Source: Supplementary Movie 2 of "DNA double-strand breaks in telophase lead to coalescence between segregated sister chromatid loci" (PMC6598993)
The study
The authors arrest Saccharomyces cerevisiae in telophase with the thermosensitive cdc15-2 allele (37 °C), make DNA double-strand breaks, mostly with the drug phleomycin (10 µg/mL, 1 h), and examine the checkpoint, the chromosomes and the spindle.

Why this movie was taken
It is one of three short films of single cells whose sister telomeres on the right arm of chromosome XII are tagged (tetO array bound by TetR-YFP; strain FM588). By the text, cells were filmed after 1 h of phleomycin or mock treatment; this movie's caption does not name the treatment, but phleomycin is likely. Green is TetR-YFP: bright foci mark the tagged telomeres, and the diffuse green is the soluble pool in the nucleoplasm. The white outlines are probably from bright field (not stated). One panel, single focal plane, stated as 2 s per frame for 2 min; the file has more frames than that implies, so the time per file frame is unsure. No clock or scale bar is known.

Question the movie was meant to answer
How do the two tagged sister telomeres move relative to each other and to the two cell bodies over about 2 min?

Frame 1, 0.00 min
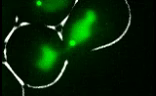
This budding yeast cell is held in telophase, with its chromosomes segregated between mother and bud but its nucleus not yet divided. Normally Cdc15, a kinase of the mitotic exit network, helps release Cdc14 so that CDK activity falls, the spindle disassembles and the cell divides. Without working Cdc15, the cell stays in late anaphase, generally with a long spindle spanning the neck. The nucleoplasmic TetR-YFP fits that state: it fills a nuclear lobe in each cell body, and a faint strand through the open neck suggests that the lobes are still connected.

The tagged telomeres end the right arm of chromosome XII, which carries the rDNA and is known to be among the last regions to separate, so they trail toward the neck. One bright focus sits at the neck-facing tip of one lobe, as expected for a trailing telomere. No second focus is resolved; the sister may lie outside this focal plane, be hidden by the nucleoplasmic signal, or overlap the visible one. The focus in the adjacent cell is separate.

The experiment asks whether these sisters, probably after phleomycin breaks, stay in their own cell bodies or move toward each other and across the neck. A single frame cannot show that.

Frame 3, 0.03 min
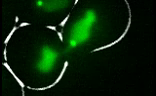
Over this first step the telophase arrest holds, and the tagged telomere stays at the neck-facing tip of its nuclear lobe. Its slight displacement is about the same as that of the focus in the adjacent cell, so it does not show directed movement. Chromatin loci in yeast generally jiggle within a confined region over seconds, so little net travel is expected unless something pulls on the chromosome or the nucleus.

The other lobe looks slightly more elongated and sits a little farther from the upper cell, but its cell outline shifts similarly. Drift or a small focus change could account for much of this, so it is not yet evidence that the nucleus is being remodelled or pulled. The faint TetR-YFP strand through the neck persists, which fits nucleoplasm still joining the lobes. The second sister telomere remains unresolved, so this interval cannot show whether the pair is approaching or separating.

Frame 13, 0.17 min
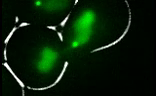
The nuclear lobe carrying the tagged telomere is now changing shape, while the telophase arrest and the telomere's place at the neck-facing tip hold. The half nearer the neck becomes narrower as its flank beside the neighbouring cell recedes, leaving a slightly bent lobe with its brightest nucleoplasm at the far end. The cell outlines stay put, so whole-cell drift does not explain this; the lobe tilting in the single focal plane could contribute.

The telomere hardly moves at first, then makes a small sideways shift with the lobe and stays about as far from the neck. The focus in the adjacent cell shifts the opposite way, which also argues against stage drift. The telomere is probably carried by the deforming nucleus, perhaps through microtubule forces at the spindle pole or pressure from the vacuole, none of which is labelled.

The other lobe changes little, and the strand through the neck, though faint, still fits a continuous nucleus. No sister focus has appeared, so approach remains untested.

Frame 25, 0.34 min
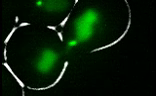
The nuclear lobe and its tagged telomere now part company: the nucleoplasm withdraws from the neck while the telomere stays behind in the thin nuclear bridge. The lobe first tapers toward the telomere; its neck-facing end then pulls back and rounds up, and the flank beside the neighbouring cell refills, so the earlier narrowing was reversible. By the end a dim gap separates lobe and focus. The previous note's idea that the deforming nucleus simply carries the telomere now looks incomplete, because the two can move independently.

The telomere dips slightly toward the neck, then shifts sideways toward the neck wall, without crossing it. The far end of the lobe moves slightly away from the neck, so pulling at the spindle pole could contribute, with the long chromosome XII arm trailing behind; tilt out of the focal plane could exaggerate the gap.

The focus is intermittently elongated but round in between. That could be motion during exposure, a stretched array or two overlapping sisters, so pairing remains unproven. The other lobe barely changes.

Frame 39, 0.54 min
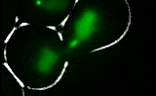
The tagged sister telomeres now show themselves as a pair that separates and comes back together on one side of the neck. The elongated focus resolves abruptly into two, one at the lobe's neck-facing tip and one closer to the neck; they stay apart briefly, then close up into a single elongated focus. Most of the return comes from the lobe-side telomere, which moves neckward while its partner stays nearly in place. The "telomere" of my earlier notes was therefore probably two overlapping sisters, at least when elongated.

Stable cohesion at this locus would not easily allow such a separation, so the sisters are probably free to move, perhaps with an elastic recoil through their chromosome arms or the nuclear bridge. Finding both in one cell body fits one sister having regressed across the neck, but no crossing is seen, and incomplete segregation remains possible. Their re-contact does not by itself show repair.

The bridge strand persists, and the other lobe shows no focus.

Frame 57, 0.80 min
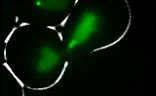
The sister telomeres go through a second round of parting and closing, still within the same cell body, so their contact looks transient rather than locked. The elongated focus lengthens and splits into two for about 10 s as the neck-side telomere advances toward the neck while its partner stays near the lobe tip; the neck-side one then draws back slightly and the pair closes again. This time the neck-side sister does more of the moving, so either can lead, and they do not get as far apart as in the first parting. The partner's brief dimming midway probably reflects motion out of the focal plane.

The nuclear lobe also reverses its earlier retreat: its far end shifts slightly toward the neck and its tapered end reaches the telomeres again. A force on the whole nucleus, perhaps through the unlabelled spindle, could produce this, with chromosome arms tethering the telomeres elastically.

The other lobe broadens slightly toward the neck but shows no focus. The bridge strand is faint, yet it has dimmed only in step with the lobes, as bleaching would do, so the two lobes probably remain connected. Neither telomere crosses the neck.

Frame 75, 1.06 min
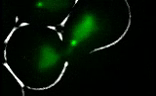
The sister telomeres now come together and stay together: the elongated focus rounds up almost at once into one compact spot and, apart from slight broadening midway, does not part again in this interval. The merged spot has a brighter peak than the stretched pair but about the same total TetR-YFP light, so both arrays probably lie within it rather than one having left the focal plane. Sisters stacked in depth could still look merged. Close contact could favour recombination between sisters if the breaks are present, but pairing or repair is not shown.

The joined telomeres then creep away from the neck toward their own lobe while the cell outline stays put, so drift is unlikely. The lobe shortens from its far end and bends briefly before straightening, and the other lobe tapers to a point at the neck. Nuclear tension or elastic chromosome arms probably contribute.

The nucleoplasmic bridge stays visible and is somewhat clearer at the end, from telomeres to neck, which supports a continuous nucleus. No telomere crosses.

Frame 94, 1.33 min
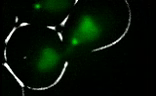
The sister telomeres now stay together through a whole interval, so this contact outlasts the earlier ones. The compact focus keeps more light than one sister alone should give once bleaching is allowed for, so both probably lie within it. That is compatible with pairing, but sisters stacked in depth would look the same. The joined focus is not fixed in place: it holds almost still, steps across the bridge away from the neighbouring cell and then outward from the neck, lingers, and moves back across the bridge, ending only slightly farther from the neck. This looks like tethered motion rather than a pull across the neck. Its slight dimming at the end probably reflects defocus.

Meanwhile the telomeres' nuclear lobe changes from a rod to a broad wedge, first filling out beside the neighbouring cell and later widening at its far end on the opposite flank, while still tapering to the telomeres. Relaxing nuclear tension or a tilting nucleus could explain this. The other lobe rounds up slightly but shows no focus. The bridge bends briefly and straightens without breaking, so the nucleus probably remains continuous.

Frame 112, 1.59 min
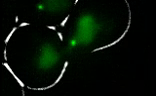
The tagged sister telomeres, if both are in the single focus, stay in contact while their nuclear lobe remodels around them. The focus shifts only slightly back and forth and ends marginally nearer the neck. It broadens briefly late on, then becomes compact and bright again without resolving into two. That could be a small relative movement of the sisters or defocus, and the brightening fits the earlier dimming having been defocus. The adjacent cell's focus ends displaced the opposite way, so stage drift is unlikely.

The lobe meanwhile changes from a wedge back to a rod, drawing in its flank away from the neighbouring cell. Its neck-facing end becomes blunter and shifts slightly neckward with the telomeres, which stay at its corner. Nucleoplasm still fills the space between them, so unlike the earlier retreat, lobe and telomeres do not part company here. Reversible nuclear tension or tilt could explain the change of shape.

The other lobe narrows slightly but shows no focus. The bridge persists and dims no more than the lobes do, as expected from bleaching. No telomere crosses the neck.

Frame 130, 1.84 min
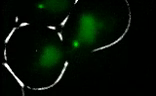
The telomere focus remains one body on the same side of the neck, but it briefly loosens: it stretches roughly along the bridge, then rounds up without splitting. If both sisters lie within it, they probably shift slightly against each other while staying close, a weaker version of the earlier partings; blur from motion could look the same.

The focus first edges neckward, then reverses and moves sideways, away from the neighbouring cell, ending slightly nearer its own lobe. The reversal begins as a step of the whole nucleus: within about 2 s both lobes and the telomeres shift the same way, toward the telomeres' cell body, while the cell outline stays put and the adjacent cell's focus does not follow. Such a joint step fits two lobes still linked, perhaps by the unlabelled spindle as well as the envelope. The lobe re-forms a taper to the telomeres and then loses it again, so the telomeres are probably only elastically coupled to it, although tilt may contribute.

The other lobe becomes rounder, still without a focus. The bridge becomes clearer midway before fading again, so its dimness at the last frame does not indicate severing. No telomere crosses the neck, and neither regression nor sister repair is demonstrated.

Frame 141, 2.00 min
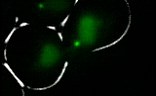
The sister telomeres, if both lie within the single focus, finish the movie together on one side of the neck. The focus holds nearly still, narrows and stretches briefly as it steps sideways, away from the neighbouring cell, then rounds up brighter and slightly farther from the neck. The stretch could be the sisters shifting against each other or motion blur. Their nuclear lobe slants toward the telomeres during that step, then straightens and broadens beside them. This fits the loose, elastic coupling suggested earlier, though tilt could contribute.

The other lobe draws to a taper toward the neck, then becomes narrower, with no focus. A faint nucleoplasmic strand still enters the neck at the end, so the nucleus has probably stayed continuous.

Over these two minutes the sisters parted and re-joined twice, then stayed in apparent contact. That supports mobile sisters able to meet, as regression would allow, but no crossing was seen, and neither phleomycin dependence nor repair can be judged from this cell.

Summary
Without active Cdc15, this yeast cell stays in telophase: the chromosomes are largely segregated, but the nucleus still spans the neck. TetR-YFP shows a nuclear lobe in each cell body and a faint strand between them, so the nucleus is probably continuous. The chromosome XII right telomeres lie at or near the neck-facing end of one lobe. They first appear as one focus (0.00 min), which lengthens as the lobe withdraws from it (by 0.34). Two foci then stand apart for about 6 s (0.40–0.47) and close, and part less widely for about 10 s (0.61–0.74) while the lobe extends back to them. From about 0.81 the focus becomes compact and does not resolve into two again, despite brief stretching. It shifts back and forth and ends slightly farther from the neck (2.00). The lobes reshape reversibly, probably under spindle, chromosome or nuclear envelope tension, and once step together with the telomeres (about 1.67). The file holds about 60 distinct images, each repeated two or three times, which fits the stated 2 s interval. The general loss of signal, shared by the adjacent cell's nucleus, is probably bleaching.

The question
The movie answers partly. The two sister telomeres behave as mobile neighbours: they separate briefly twice and re-join each time, with either one able to lead. From about 0.81 to 2.00 min, some 70 s, they appear to stay together. Their total light hardly changes on merging and, allowing for bleaching, stays nearer that of two sisters than one, so both probably lie in the compact focus. The authors class this cell as stable coalescence with transient disengagement, which fits. In another of their films, labelled unstable, two foci are resolved in most images rather than about one in six. All visible movement here is in one cell body, neither telomere crosses the neck, and the other lobe never shows a focus. A single plane cannot exclude sisters separated in depth. Regression from the other body, a phleomycin effect and repair are not shown.

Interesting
1. The telomeres often sit beyond the edge of the nucleoplasmic lobe (0.34, 1.33, 1.84), and the adjacent cell's focus looks similar. The intervening region could be rDNA or nucleolus with little free TetR-YFP, or narrow bridge. The offset is clear, but its cause is a guess. Nop1 and nuclear envelope markers with z-stacks would test it.

2. The lobe withdraws and re-extends while the telomeres move little, suggesting loose, elastic coupling between nucleus and chromosome arm; yet near 1.67 both lobes and the telomeres step together, as linked parts would. I am moderately confident in the reshaping, less in the mechanics, because tilt could contribute. Imaging the spindle, envelope and vacuole in 3D, with and without nocodazole, would separate the forces.

3. Brief partings give way to lasting contact, which might mean pairing, or chance within a confined space. Confidence is low from one cell. Fast 3D tracking of many phleomycin- and mock-treated cells, with and without Rad52, could compare contact times.

